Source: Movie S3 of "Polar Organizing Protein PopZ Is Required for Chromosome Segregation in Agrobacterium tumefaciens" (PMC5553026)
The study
The authors examine where PopZ is located in the rod-shaped bacterium A. tumefaciens, which grows by budding from one pole, and what it does, using fluorescent fusions, a popZ deletion and time-lapse microscopy, with Caulobacter crescentus as the comparison.

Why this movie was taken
To compare PopZ with two histidine kinases whose C. crescentus relatives are polar proteins. Two panels, labelled PdhS1-GFP (left) and DivJ-GFP (right). In each, the named kinase is fused to superfolder GFP (green) and expressed at low level from a plasmid, together with mCherry-PopZ (red) made from the native popZ promoter; these cells have normal morphology. Fluorescence is overlaid on phase contrast (grey). Live cells grow on an agarose pad at room temperature, imaged by wide-field microscopy with a 100× objective. 11 frames; no clock or scale bar is visible in the supplied frames, and the frame interval is not stated.

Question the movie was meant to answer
Where are PdhS1 and DivJ in the cell relative to PopZ, and do their positions change as cells grow and divide?

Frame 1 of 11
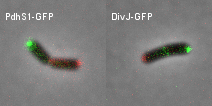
Each Agrobacterium rod is built asymmetrically. Earlier work shows that its old pole is largely inert, while new wall is inserted at the new pole, where PopZ gathers during growth (PMC5686542). Late in the cycle, growth and PopZ shift to the division site, which becomes a new pole in each daughter. PdhS1 and DivJ belong to a family of histidine kinases that regulate DivK and, through it, the CtrA cell-cycle pathway (PMC7003649). In Caulobacter, PopZ forms a polar scaffold that helps recruit DivJ, so the movie asks whether these kinases share a pole with PopZ here, and whether they stay there through division.

Both cells start with kinase and polar PopZ at opposite ends. PdhS1 is concentrated at one pole, with fainter signal in the adjoining half, and mCherry-PopZ caps the far pole. This cell is sharply bent and narrowed at midcell and its PopZ is already switching: a second, weaker PopZ focus sits at the constriction, on the side of the half that carries the cap, with strong haze between the two. The other half has almost none, which could mean exchange between halves is already restricted, though one frame cannot prove it. DivJ forms a compact polar cluster with weak, noisy signal along the body, while PopZ sits faintly at the opposite pole; no clear constriction shows, suggesting an earlier stage. By PopZ position, both kinases probably occupy old poles.

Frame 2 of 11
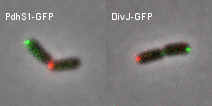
In the PdhS1 cell, PopZ has completed its switch from the growing pole to the division site: the far cap is gone, and the weaker midcell focus already present has become a single bright mCherry-PopZ focus at the constriction, mainly on the side of the half that held the cap. The haze in that half has also thinned, so released PopZ may have been recaptured at midcell, though turnover plus new synthesis could look the same. The halves now meet at a sharper angle, consistent with a deepening constriction, but separation isn't established. PdhS1 stays at its pole, so PopZ's move does not carry the kinase along.

The DivJ cell has narrowed at midcell, yet PopZ remains at its original pole and is more concentrated there. In this cell, constriction therefore visibly begins before PopZ relocates. It has lengthened mainly toward the PopZ end, supporting that end as the growing pole and DivJ's as the old one. DivJ stays put; faint midcell signal is too weak to call recruitment.

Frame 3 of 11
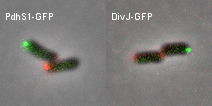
The PdhS1 cell has probably finished dividing. Its halves have slid past one another, so the PopZ focus now marks the exposed new pole of the daughter that lacks the PdhS1 cluster, while its sister's new pole has only a trace. PopZ built up at the division site has thus been shared unequally, at least for now. PdhS1 remains at the old pole of one daughter; the other shows only diffuse kinase, with no cluster yet at the pole that PopZ left.

The DivJ cell is now midway through the switch its neighbour has made. PopZ at the growing tip has fallen to roughly half and spread along the rim, while a new PopZ focus at the deeper constriction is already slightly brighter than what remains at the tip. The haze between them is unchanged. Two sites holding PopZ at once fits dispersal and recapture better than a cluster moving intact, with released protein perhaps captured too quickly to accumulate, though new synthesis could contribute. The halves are offset, but full separation isn't clear. DivJ stays at the opposite pole, and its doubtful midcell signal has not grown.

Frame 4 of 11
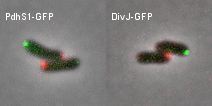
Both lineages now have daughters lying side by side, so division is very probably complete, and PopZ marks the poles that division created. In the PdhS1 pair, the sister that had only a trace now has a distinct mCherry-PopZ focus at its new pole, though smaller than its partner's. The unequal sharing I noted is therefore partly evening out, probably by new synthesis or capture of diffuse PopZ.

In the DivJ pair, PopZ has completed its switch: the far pole has cleared, and a bright focus sits at the new pole of that same daughter, while its sister shows none. In both pairs, the daughter from the PopZ-bearing half gets more PopZ, as expected if released protein is mostly recaptured within that half.

Both kinases hold their original old poles. A faint PdhS1 spot has appeared at the pole PopZ left, perhaps an early sign of that pole maturing; DivJ shows no clear equivalent.

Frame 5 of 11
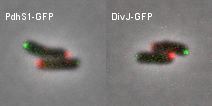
All four daughters are now elongating from the poles that division created, and PopZ stays at the advancing tips. In both pairs the PopZ ends push further past each other while the kinase-side ends barely move. This is the pattern expected of tip growth, since simple sliding would shift both ends of a cell together.

PopZ sharing keeps evening out. The PdhS1-inheriting daughter now has a PopZ cap close to its sister's, and the DivJ-inheriting daughter, which showed none, has gained a faint patch at its new pole. With division very probably complete, new synthesis or capture of that cell's own diffuse PopZ is the likely source.

The poles that PopZ left are starting to acquire kinase. The faint PdhS1 spot persists slightly more clearly, and DivJ now shows a weak spot at the equivalent pole. Both spots form without local PopZ, so continued PopZ presence is not needed there. The original kinase clusters have not moved.

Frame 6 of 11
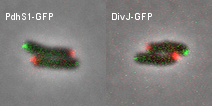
All four daughters are still in their polar growth phase, and each keeps PopZ at the pole that is extending. In both pairs the PopZ-capped tips have pushed further along their sisters while the kinase-side ends hold nearly still. PopZ therefore stays with the advancing tip rather than being left behind as new wall is added, probably through continual exchange with its diffuse pool, though this movie cannot measure turnover.

The DivJ-inheriting daughter's faint PopZ patch has gathered into a clearer focus, still about half as strong as its sister's. Its late start thus looks like a delay in assembly rather than a lasting difference in fate.

PdhS1 and DivJ keep their bright clusters at the original old poles. At the poles that PopZ left, both weak kinase spots have strengthened a little. DivJ's stands out more than before, although diffuse kinase signal in the cell has risen too and part of the spot trails into the body, so recruitment there is likely but still early. No daughter shows a clear new constriction or midcell PopZ, so the next switch has not visibly begun.

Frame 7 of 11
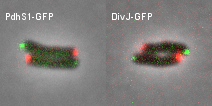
The daughters that lacked an inherited kinase cluster are now building one at their old poles. The DivJ signal there, growing since it first appeared, has tightened into a distinct spot, still weaker than its sister's, while that cell's PopZ stays at the opposite, growing tip. PdhS1's equivalent spot has strengthened by about half as well, though it stands out less. Both kinases probably gather there through a cue other than local PopZ, such as maturation of the pole once growth has left it. The bright DivJ cluster now lies almost against a PopZ focus, but the two belong to different sisters, so this is not co-localization.

All four daughters keep elongating mainly at their PopZ tips, most clearly in the PdhS1 pair's daughter without the bright kinase cluster. The DivJ sisters have bowed apart in the middle while still touching near their ends, probably because growth is straining sticky contacts there. The PdhS1-inheriting daughter's PopZ is about four-fifths of its sister's, but the DivJ-inheriting daughter still has only about half of its sister's. No midcell PopZ has appeared.

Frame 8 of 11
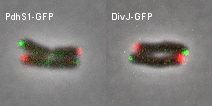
The PdhS1 daughters are probably moving from pure tip growth toward their next division. The PdhS1-inheriting sister has developed a sharp notch and bend near midcell, consistent with early constriction, although a cell growing against its sister could also buckle there. PopZ has not gathered at the notch and still marks both growing tips, which have advanced again. That would repeat the order seen in the first DivJ cell, where narrowing preceded PopZ relocation. PopZ's foci in this pair have weakened, with more speckled mCherry in the cell bodies. This may be the start of dispersal, but one interval can't settle it.

The DivJ-inheriting daughter's PopZ cap keeps growing and has reached about two-thirds of its sister's, so its delay is being made up but is not erased. Its PopZ tip has advanced clearly.

PdhS1 and DivJ keep their bright old-pole clusters. The second DivJ spot has strengthened again opposite that cell's PopZ, which supports real recruitment, while PdhS1's equivalent has paused. A PdhS1 spot near midcell of the sister without the bright cluster is as bright as that cell's polar spot here, but the two cells press together there and one frame cannot show recruitment.

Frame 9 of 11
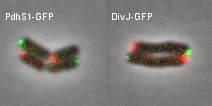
The PdhS1-inheriting daughter has now made its own PopZ switch, completing one turn of the polarity cycle within this movie. Its growing tip has lost its mCherry-PopZ cap, and a bright focus sits at the notch, mostly on the side of the half that held the cap, as in its mother. This confirms that the notch I thought might be buckling is very probably a division site, and that narrowing again came before PopZ arrived. This daughter assembled its polar PopZ later than its sister yet relocated it first, so that delay did not hold back its next division.

The sister has bent and narrowed at midcell but keeps weaker PopZ at its tip, so it is probably one step behind. Its PdhS1 spot is now distinct at the opposite pole, making recruitment there convincing, while the newly vacated pole has no kinase cluster yet.

The DivJ sisters have lengthened slightly with PopZ still polar, and both DivJ clusters persist at the old poles.

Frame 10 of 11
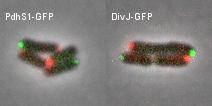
The PdhS1-inheriting cell has very probably divided. Its halves have slid apart, and PopZ is shared unequally as in its mother: the half that had held the polar cap takes a bright mCherry-PopZ focus at its new pole, while the half with PdhS1 shows only a faint patch. Its sister is now switching. PopZ at its former growing tip has fallen by about half to a weak patch, and its midcell is sharply offset. The bright focus lies where these two cells touch, so it may combine PopZ from both, and separation of the sister isn't certain.

In the DivJ pair, the daughter that built its own DivJ cluster has constricted deeply while keeping most PopZ at its tip, so narrowing again leads. Here it is the sister without inherited kinase that constricts first, the reverse of the PdhS1 pair, so the movie shows no consistent link between kinase inheritance and timing. The sisters have straightened together, consistent with strained contacts slipping.

All four kinase clusters remain at old poles.

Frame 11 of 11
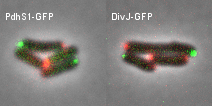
The DivJ-GFP daughter that built its own kinase cluster is now switching its PopZ and has very probably divided, within one interval. Its halves have snapped to an angle, and a bright mCherry-PopZ focus marks the new pole of the half that held the cap, with only faint PopZ on its partner. The switch is not complete: the old tip keeps a distinct focus, about half its earlier strength, so PopZ occupies both ends of that half at once, as in the first DivJ cell midway through its switch. This is another clear case of unequal sharing, supporting recapture mainly within the PopZ-bearing half. Its sister still has PopZ at the growing tip, which has advanced.

In the PdhS1 pair, the later sister has cleared the last PopZ from its former tip, completing its switch, although the shared focus still cannot be assigned to one cell. The faint PopZ patch on the new pole of the half that carries the original PdhS1 cluster has strengthened, so sharing is beginning to even out there, as it did a generation earlier.

PdhS1 and DivJ remain at old poles. Across the movie, PopZ cycles from growing tip to division site while established kinase clusters stay opposite the growing tip, unlike Caulobacter DivJ, which PopZ helps recruit through SpmX (PMC5347347).

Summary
Agrobacterium grows from one pole, then makes new poles by dividing. PopZ follows this cycle, while the kinases mark the opposite, old pole. At the start (frame 1), PdhS1 or DivJ clusters lie opposite polar mCherry-PopZ, and the PdhS1 cell already has a second, weaker PopZ focus at its constriction. PopZ finishes leaving the growing tip for the division site in the PdhS1 cell by frame 2 and does so in the DivJ cell over frames 3–4, probably by dispersal and recapture. Both cells have very probably divided by frame 4, and PopZ marks the new poles, unequally at first. The daughters then elongate from those PopZ-capped tips (frames 5–8) and the PopZ difference narrows without vanishing, to about two-thirds of the stronger sister's by frame 8 in both pairs. Daughters without an inherited kinase cluster gradually build one at the pole PopZ vacated, distinct for DivJ by frame 7 and PdhS1 by frame 9. The PdhS1-inheriting daughter relocates PopZ by frame 9 and its sister by frame 11; one DivJ daughter very probably divides by frame 11 with its PopZ switch still incomplete. Only frame numbers are available, so these times are relative.

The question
PdhS1 and DivJ occupy the old pole, opposite PopZ while it marks the growing pole (frames 1, 6 and 9). Their established clusters do not relocate during growth or division; each stays with the daughter that keeps that pole. New clusters do form at old poles in the other daughters (frames 7 and 9), whereas PopZ moves from tip to division site (frames 1–2, 3–4, 9 and 11). Apparent contacts, as in DivJ frame 9, involve different sisters. The movie answers position and persistence clearly for these two lineages, but each kinase has one founder and is plasmid-expressed. It does not show whether PopZ affects the kinases indirectly; that needs the popZ deletion.

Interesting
First, the half that held polar PopZ receives most of it at division (frames 3–4, 10 and 11). Recapture within a partly closed compartment could explain this. I am fairly sure of the pattern, less of the cause. Photoconverting polar PopZ while imaging a membrane or cytoplasmic marker would test it.

Second, visible narrowing precedes PopZ relocation (DivJ frame 2, PdhS1 frame 8, DivJ frame 10); the first PdhS1 cell cannot test this, because it enters the movie with both under way. Early constriction may therefore not need much midcell PopZ, and PopZ might instead read the division site. I am moderately sure, because dim PopZ could be missed and bending can mimic constriction. Imaging FtsZ with PopZ, and depleting FtsZ, would test the order.

Third, new kinase clusters appear only after PopZ leaves that pole, and faintly at first. A slow pole-maturation cue, or exclusion by PopZ or growth, could cause the lag. I am confident of the order, but exclusion is speculative. Tracking kinase arrival in ΔpopZ cells, and in cells with growth blocked, would separate these ideas.

